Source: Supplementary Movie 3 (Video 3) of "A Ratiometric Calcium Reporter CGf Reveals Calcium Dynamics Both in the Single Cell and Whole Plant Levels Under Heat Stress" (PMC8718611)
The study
The authors built CGf, a calcium reporter in which mCherry is fused to GCaMP6f, expressed it in Arabidopsis thaliana from the Ubiquitin10 promoter, and used it to follow cytosolic calcium in leaves and pollen tubes, with and without heat.

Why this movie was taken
It belongs to the description of pollen tubes at room temperature, without heat treatment. Pollen was germinated in vitro on agar medium and imaged by spinning disk confocal microscopy (63x objective). Green is GCaMP6f, brighter when calcium rises; magenta is mCherry, a reference that does not depend on calcium. It is a single merged view. The paper calls the first 10 µm of the tube the tip and the following 50 µm the shank. The printed clock, read as min:s, runs from 00:00 to 18:08. The methods give 1 s intervals, but frame count and clock suggest about 2 s per frame. No scale bar is visible in the frames supplied.

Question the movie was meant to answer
How does cytosolic calcium vary over time and along a pollen tube under normal conditions, and how does it relate to tube growth?

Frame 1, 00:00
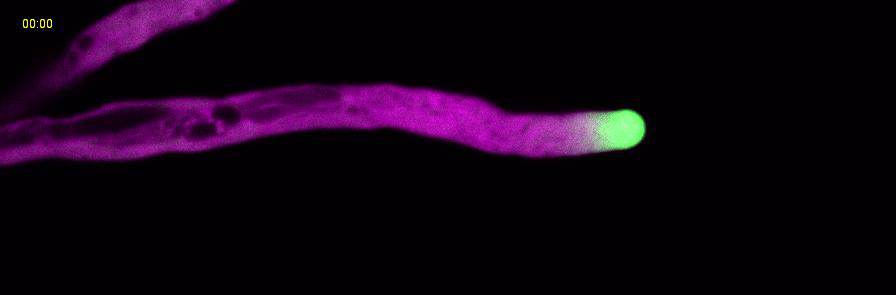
A pollen tube is a single cell that extends only at its apex, where secretory vesicles deliver new membrane and wall while turgor stretches the soft dome. In pollen tubes generally, calcium enters through channels in the apical plasma membrane, and pumps and buffers clear it behind the tip. The resulting gradient helps regulate actin and exocytosis, so calcium and growth feed back on each other and often oscillate. CGf tests this here without heat: GCaMP6f reports cytosolic calcium, while the fused mCherry shows where the reporter is, whatever the calcium level.

At the start, this tube holds a strong tip-focused calcium gradient. GCaMP6f dominates the apical dome for about one tube width, then gives way over a similar distance to a shank where mCherry dominates, so calcium is low there. Because mCherry continues through the shank, a lack of reporter cannot explain the drop. The dome is so bright that finer differences within it may be hidden by saturation. Farther back, large vacuoles exclude the cytosolic reporter and leave dark compartments, whereas the younger cytoplasm nearer the tip is dense. A neighbouring tube shows low calcium along its visible shank, but its tip is out of view. The gradient suggests an active apex, though one frame cannot show whether the tube is growing or oscillating.

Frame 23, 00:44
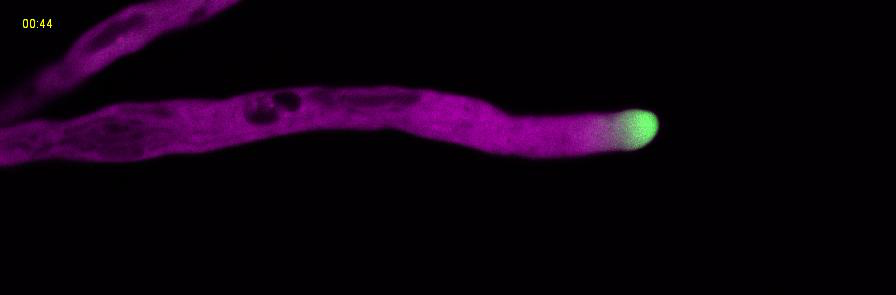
The pollen tube is growing while its apical calcium flickers in pulses lasting seconds. The dome advances by roughly 0.3 tube widths in 44 s, while the bend behind it stays put, so this is tip extension and not drift. GCaMP6f at the apex falls at 00:08, is fully back at 00:10, falls again at 00:20–00:22 and is high at 00:24, 00:30 and 00:40. mCherry persists through the dips, which argues against reporter loss. Even the troughs keep a weak tip-high gradient, so influx probably slackens relative to calcium removal for a few seconds without the apex losing its polarity. Growth carries on through these pulses.

At 00:06 calcium also flares about ten tube widths back, in cytoplasmic strands around a pair of dark, rounded bodies, and it is nearly back to baseline by 00:12; a smaller rise follows nearby at 00:38. No wave links this site to the apex; local influx or release from stores could explain it.

The paired bodies move tipward faster than the tube grows, with a longer, paler body ahead of them. In Arabidopsis pollen tubes the vegetative nucleus normally travels ahead of the two sperm cells (PMC8062503), so this trio is probably the male germ unit, although no marker here proves it.

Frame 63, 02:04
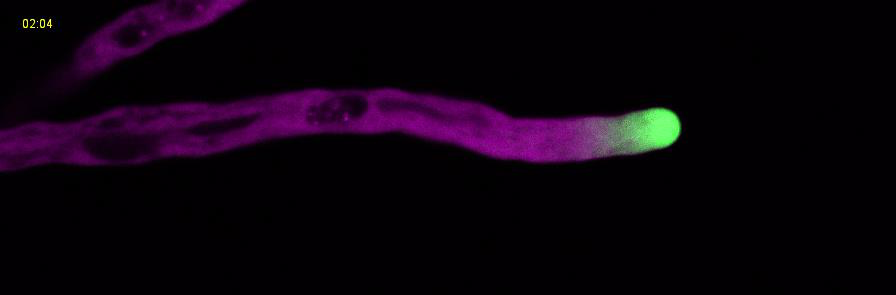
The pollen tube keeps extending through continued rapid calcium pulses, then briefly loses its tip-high gradient as calcium rises along the shank. The dome weakens near 01:20 and is strong again by 01:36–01:38. From 01:32 GCaMP6f is also raised about two tube widths back, and this shoulder persists, patchily, for almost half a minute. At 02:00 it extends past the bend, beside the pale body thought to be the vegetative nucleus, just as GCaMP6f almost vanishes from the apex, so calcium is higher behind the tip than in it. Within 4 s the dome is strong again. Influx spreading back faster than pumps clear it could start such a shoulder, but its presence while the apex is empty points to separate entry or store release in the shank. mCherry persists throughout, and no travelling front is resolved.

The tip adds about half a tube width in 80 s, but it slows to roughly half its earlier pace after about 01:36, while the shoulder is present. The two changes coincide; this movie cannot show that one causes the other.

The paired bodies, probably sperm cells, again outpace the tip, gaining more than one tube width on it, and overlap in the view by 02:04. Bright mCherry spots lie among them.

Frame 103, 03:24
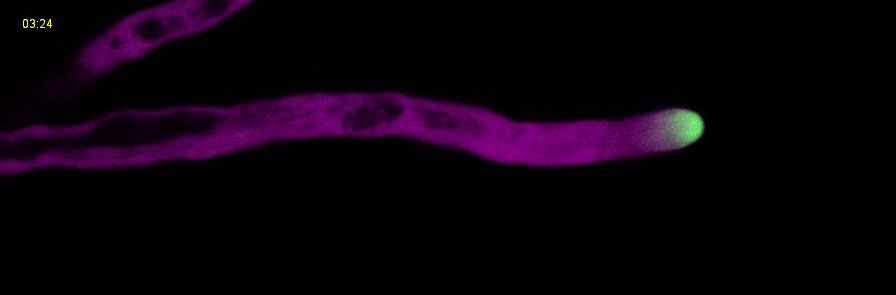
The pollen tube changes its growth pace while its average apical calcium stays much the same. Over 02:04–02:30 the tip extends at about 0.25 tube widths per minute, continuing its slow spell, then at about twice that pace until 02:58, and at about 0.35 by 03:24. Meanwhile GCaMP6f at the apex keeps pulsing, with brief lows at 02:12 and 02:28–02:30 and highs at 02:22, 02:32, 02:40 and 02:52. The low at 02:28–02:30 lasts only seconds, so it is not a long trough matching the slow growth. Average calcium therefore does not set this change of pace; secretion or wall yielding could. The dome also tapers as growth picks up, perhaps because expansion concentrates at the very apex.

The shank shoulder is cleared, but at 02:16 calcium rises for one frame in cytoplasm beside the pale leading body, about four to seven tube widths back, while the apex is high. The neighbouring tube has its own bright shank flare at 02:22, fading by 02:24, so such rises are not peculiar to this cell.

The paired bodies keep their distance from the tip and appear as two lobes again, as expected for two cells that overlapped without fusing. The pale body ahead of them reaches the bend. Farther back, vacuoles seem to merge into one long compartment, pressing cytoplasm against the wall, though a focus change could contribute.

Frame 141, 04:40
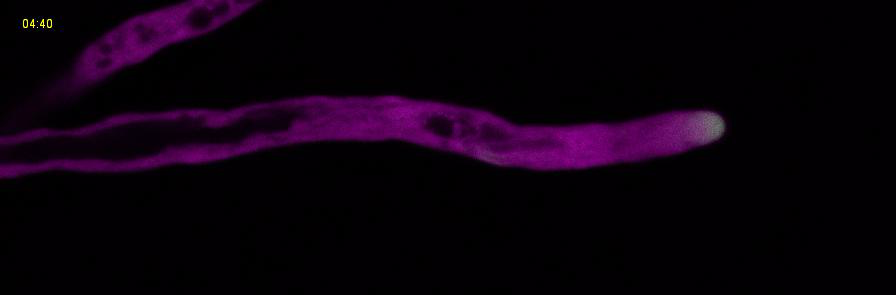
The pollen tube slows to about half its pace, from roughly 0.45 to 0.24 tube widths per minute, after about 04:14, and its average apical calcium is lower by then. The apex does not lose its gradient in one slow collapse. GCaMP6f keeps pulsing within seconds: it dips at 03:44 and 03:54, is strong at 03:36, 04:00 and 04:22, is strong again at 04:34, and is only a faint cap at 04:40. What changes is the mean, which drifts down relative to mCherry as the dips deepen. Reduced apical influx could slow secretion, or slower expansion could reduce influx; both may also follow a shared driver. This movie cannot show which fell first.

The shank becomes active at the bend. Calcium rises on its outer flank at 03:46, then from 04:04 to 04:16 in strands around the paired bodies and the pale body ahead of them, and from 04:30 on the outer flank again. The last rises accompany both strong and weak apical signal. With no signal linking these patches to the apex, local entry or store release seems likelier than a wave.

The paired bodies, probably sperm cells, reach the bend by about 04:12 and stall. The rear vacuole advances until its front is just behind them, then retreats, so organelle movement along the shank is reversible.

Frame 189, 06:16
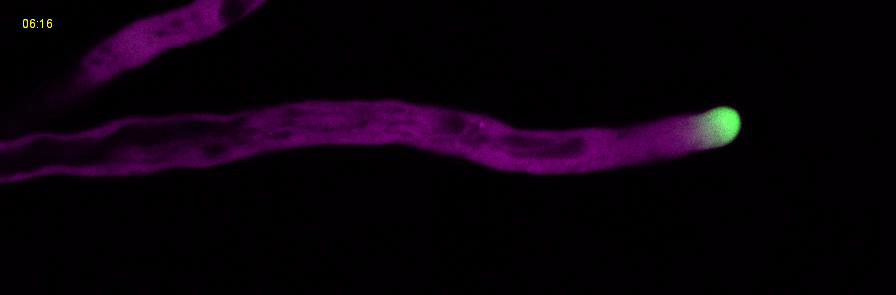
The pollen tube keeps growing at its slower pace while apical calcium pulses about every 6–12 s. Highs come at 05:02, 05:10, 05:32, 05:40 and 06:04, separated by lows such as 04:48 and 05:22, and the lows still keep a weak tip-high signal. The tip adds about 0.4 tube widths in 96 s, nearly evenly, so extension averages over many pulses. Secretion and wall yielding may simply respond more slowly than calcium. The dome begins to veer to one side, its axis turning by about ten degrees, and its calcium looks slightly skewed that way, perhaps because secretion is shifting there.

Shank calcium runs on its own schedule. Rises repeat at the bend until 05:18 and again at 05:36, next to the stalled male germ unit. At 05:56 a very bright flare fills the cytoplasm between the paired bodies and the pale leading body, and it is gone 2 s later, although the apex changes little. Separately, GCaMP6f flares at 05:42–05:46 in thin cytoplasm beside the long rear vacuole, more than ten tube widths back, while the apex is bright, and it returns there from 05:54 to 06:06. Local influx or store release, then rapid pumping, fits better than spread from the apex. The closeness to the germ unit and vacuole front may reflect stores gathered there, but nothing here marks them.

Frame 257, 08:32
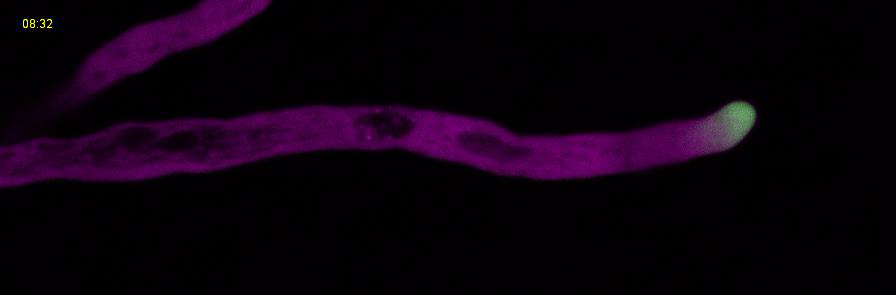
The pollen tube keeps extending at a nearly even, somewhat slower pace while strong calcium flares appear in its shank. At 06:44 GCaMP6f flares around the pale leading body, probably the vegetative nucleus, filling the cytoplasm about three to six tube widths behind the tip and outlining the body; it fades and returns until 06:58. Smaller rises follow between this body and the paired ones at 07:12, just behind the dome at 07:34–07:42, and as a flank patch ahead of the body at 08:18–08:20. The apex keeps pulsing every 4–20 s, with a deep low at 06:42 and a high at 07:00. The flares therefore add calcium locally, by entry or store release, without replacing the tip gradient.

The tip adds about 0.4 tube widths in 136 s without pausing at particular apical lows, so wall yielding and secretion probably average over the pulses. The dome axis turns by roughly another twelve degrees. GCaMP6f is usually very slightly displaced toward the side it turns to; localized secretion could steer it, but the bent shape of the dome could also give so small a skew.

The paired bodies and the pale one retreat together by about 2.5 tube widths from about 07:00 until 08:10, then return partway. The retreat begins just after the flares, perhaps by coincidence. Such back-and-forth runs are known for sperm cells in Arabidopsis pollen tubes (PMC7921805).

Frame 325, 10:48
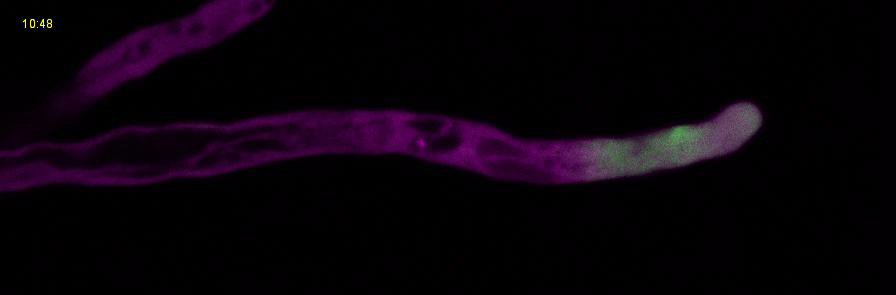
The pollen tube changes its calcium regime as growth nearly stops. The tip adds only about 0.13 tube widths in 136 s, less than a third of its recent pace. From about 08:52, GCaMP6f no longer stays raised between apical pulses: the dome empties almost completely for seconds at a time, then fires discrete pulses about 16 s apart, some as strong as those at 09:16 and 10:34. mCherry persists, so this is a calcium change. In other Arabidopsis pollen tubes, growth arrest likewise brings a lower apical baseline and calcium spikes with a period of 17 ± 5 s (PMC5853864). Strong pulses clearly do not restore growth; secretion or wall yielding may be limiting.

Shank calcium is unusually active. It rises ahead of the pale leading body at 08:52–08:54, around its front at 09:26–09:38 and again at 09:54–10:08, and near the rear vacuole at 10:16–10:22 and 10:38. At 10:44 a patch appears about three to four tube widths behind an empty apex, at 10:46 a brighter hot spot lies about two widths back, and at 10:48 calcium reaches the dome while the shank still exceeds it. This order suggests tipward spread, perhaps by calcium-triggered release, although successive separate sources could mimic it.

The neighbouring tube has a transient at 09:18 and a fainter one at 09:40.

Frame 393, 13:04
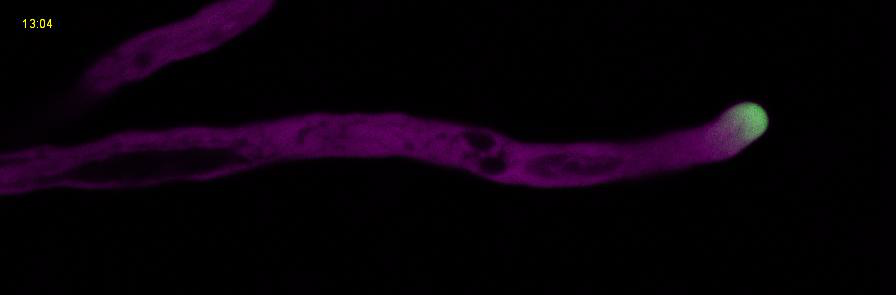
The pollen tube continues its apical calcium pulses with little growth, while the zone just behind the dome keeps raising calcium of its own. Apical GCaMP6f peaks at 10:56, 11:08, 11:54, 12:24 and 13:00, among others, and almost vanishes between some of them, as at 11:34. The dome at 13:04 is therefore one more pulse and not a gradual rebuilding of the gradient. mCherry remains, so entry must repeatedly overtake and then fall behind pumping and buffering. The tip adds only about 0.15 tube widths in 136 s.

The subapical hot spot, about two tube widths back, recurs until 11:10 and returns weakly from 12:08. At 10:58, 11:02, 12:12 and 12:46 it outshines the dome for a few seconds, so calcium entry or release is not confined to the apex here. Farther back, calcium rises in cytoplasm at the front of the long rear vacuole at 11:14–11:16 and 11:24–11:32, and at 12:42 roughly a dozen tube widths from the tip, each time clearing within seconds, again suggesting local sources.

The paired bodies move tipward by about one tube width, mostly after 12:18. Their bright mCherry spots lie largely between or beside them. The body ahead is only partly dark and has a curved outline, compatible with the vegetative nucleus.

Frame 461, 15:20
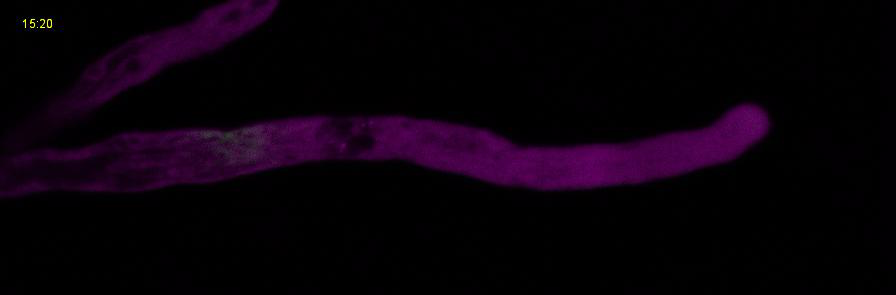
The pollen tube shows no measurable growth although its apex keeps firing strong calcium pulses, so high apical calcium alone is not enough for extension here. The tip stays within a few hundredths of a tube width for 136 s. GCaMP6f peaks in the dome at 13:12, 13:38, 13:56, 14:16, 14:58 and 15:12, among others, 6–20 s apart, and is almost absent from the dome in about a quarter of the frames between. Secretion or wall yielding is probably limiting, while apical influx remains excitable.

The shank fires less often. Calcium rises faintly at two sites at 13:32, along the outer flank of the bend at 13:48–13:52, and about a dozen tube widths back at 15:20, all while the apex is low. At 14:50 a patch just behind the dome brightens before the dome does, and the apex peaks 8 s later, so this pulse may begin subapically. The apex is also low many times with a quiet shank, so the two do not simply alternate. The flank bias at the bend hints at entry across the plasma membrane, though store release remains possible.

The paired bodies retreat about three tube widths by 14:10, advance by one, then retreat again, so intracellular transport continues without growth. The long rear vacuole breaks into thinner dark strands as cytoplasm fills its place, through remodelling or movement out of focus.

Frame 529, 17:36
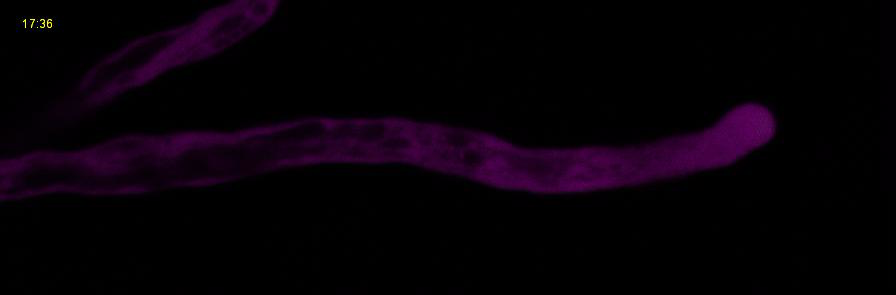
The pollen tube regains at most very slow growth while its apical calcium pulses continue. The tip adds roughly 0.1 tube widths in 136 s, most of it by about 16:20, which is close to what can be detected. GCaMP6f peaks in the dome at 15:30, 15:50, 16:18, 16:34, 16:46, 17:08 and 17:28, and nearly vanishes at 16:00 and 17:36, so no gradient is steadily rebuilt or lost; influx repeatedly outruns removal and then drops below it. mCherry persists through the lows.

The rear-shank rise is gone by 15:22, but calcium is not confined to the apex. At 16:14 a patch just over one tube width back, on one flank, is brighter than the dome, and the dome fills within the next 4 s, so this pulse may have begun subapically. From 16:54 to 17:02 a faint patch appears two to three and a half tube widths back while the apex is low at first. Such patches again favour local entry or store release behind the tip.

The paired bodies surge about 2.5 tube widths tipward by 15:42, reach the bend, then drift back by about one, consistent with the saltatory transport known for sperm cells (PMC7921805). The pale body lies beyond the bend for part of this time. Large dark compartments, probably vacuoles, again fill the rear shank, so the earlier breakup was temporary or a focus effect.

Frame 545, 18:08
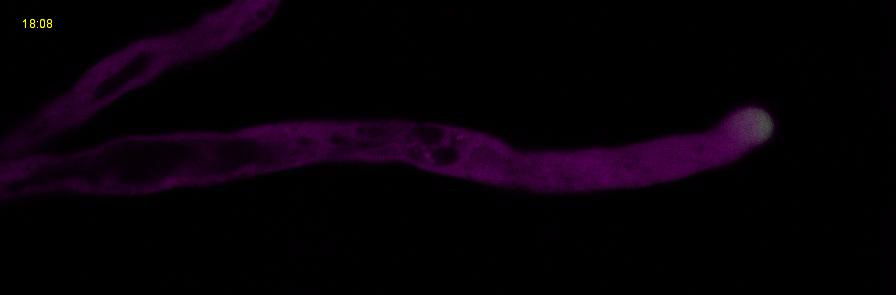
The pollen tube continues its apical calcium pulses without measurable growth, so calcium cycling persists even when extension has stalled. GCaMP6f returns to the dome within 4 s of the 17:36 low, is strongest at 17:48, almost gone by 17:52, returns as a cap at the very apex at 17:54–17:56, fades to a trace at 17:58–18:02 and rises weakly by 18:08. The two clearest highs are only about 8 s apart, and neither signal nor spacing is regular. Each high suggests a burst of apical influx followed by pumping and buffering within seconds. Growth may be limited by secretion or wall stiffness and not by a lack of calcium signals, though 32 s is short for detecting such slow extension.

No shank rise accompanies either the low or the recovery, so apical pulses can run alone. The paired bodies, probably sperm cells, drift back about half a tube width, showing that intracellular transport continues. The neighbouring tube also becomes clearer as mCherry in this one dims, so a focus change may explain the altered rear vacuoles.

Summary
The pollen tube is one cell extending at its apex, where secretion supplies membrane and wall and turgor stretches them. In pollen tubes generally, apical calcium influx and removal behind it maintain a tip-high gradient. Here apical GCaMP6f pulses throughout, often every 6–20 s, while mCherry persists. Growth falls in two main steps: about 0.38 tube widths per minute until about 04:12, about 0.2 until about 08:40, then at most about 0.07, with none measurable at 13:04–15:20 and 17:36–18:08. Total extension is nearly 3 tube widths. Calcium changes alongside: the early apex stays high between dips, the mean is lower from about 04:14, and from 08:52 the dome empties almost completely between discrete pulses. The dome axis also turns by some 20 degrees between about 04:40 and 08:32. Many local rises occur in the shank, sometimes exceeding the apex (02:00, 10:46, 12:46, 16:14). Two dark bodies with a paler one ahead shuttle along the shank; they are probably the male germ unit, two sperm cells behind the vegetative nucleus. mCherry dims, probably partly from bleaching, so early and late peak heights cannot be compared directly.

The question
The movie answers this largely for one tube. Calcium is usually highest at the apex but fluctuates within seconds, and the shank is mostly low with brief local rises. Over minutes, growth and mean apical GCaMP6f relative to mCherry decline together. Over shorter times they separate: growth halves and recovers at 01:36–02:58 with mean apical calcium nearly unchanged, and strong late pulses accompany almost no extension. High apical calcium is therefore not sufficient for growth here. Frames 2 s apart and blurred tip edges give no reliable phase lag between single pulses and growth. In a wider view of the same recording, the neighbouring tube extends about 9 tube widths at a nearly steady pace and keeps its tip gradient, so the slowing is particular to this tube.

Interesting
Apical calcium switches from a sustained high to separate spikes, about 16 s apart at first, as growth nearly stops (08:40–09:00). Arabidopsis tubes elsewhere show the same combination on growth arrest: a lower baseline and spikes with a period of 17 ± 5 s (PMC5853864). Influx may stay excitable while secretion or wall yielding is limiting. Since the neighbour keeps growing under the same light, general phototoxicity or failing medium seems unlikely. I am confident of the switch, not its cause. Test it with an exocytosis reporter and wall-stiffness measurements across the transition.

Shank calcium rises recur around the probable germ unit (00:06, 05:56, 06:44, 09:38), at the rear vacuole front (05:42, 10:38, 12:42) and just behind the dome (11:02, 12:46, 16:14). Most are separate from the apex, but at 10:44–10:48 calcium appears progressively nearer the tip, as if spreading. Store release or plasma-membrane entry could explain them. The rises are clear; their source is not. Test them with faster imaging, nuclear, sperm, vacuole and ER markers, and channel blockers.

The apex turns while calcium is displaced toward that side in most frames, but by only about one hundredth of a tube width. Asymmetric influx could direct secretion, or the bent dome could produce the skew. I am confident of the turn, but only weakly of the calcium link. Test it with three-dimensional ratio imaging and local calcium uncaging on one flank.

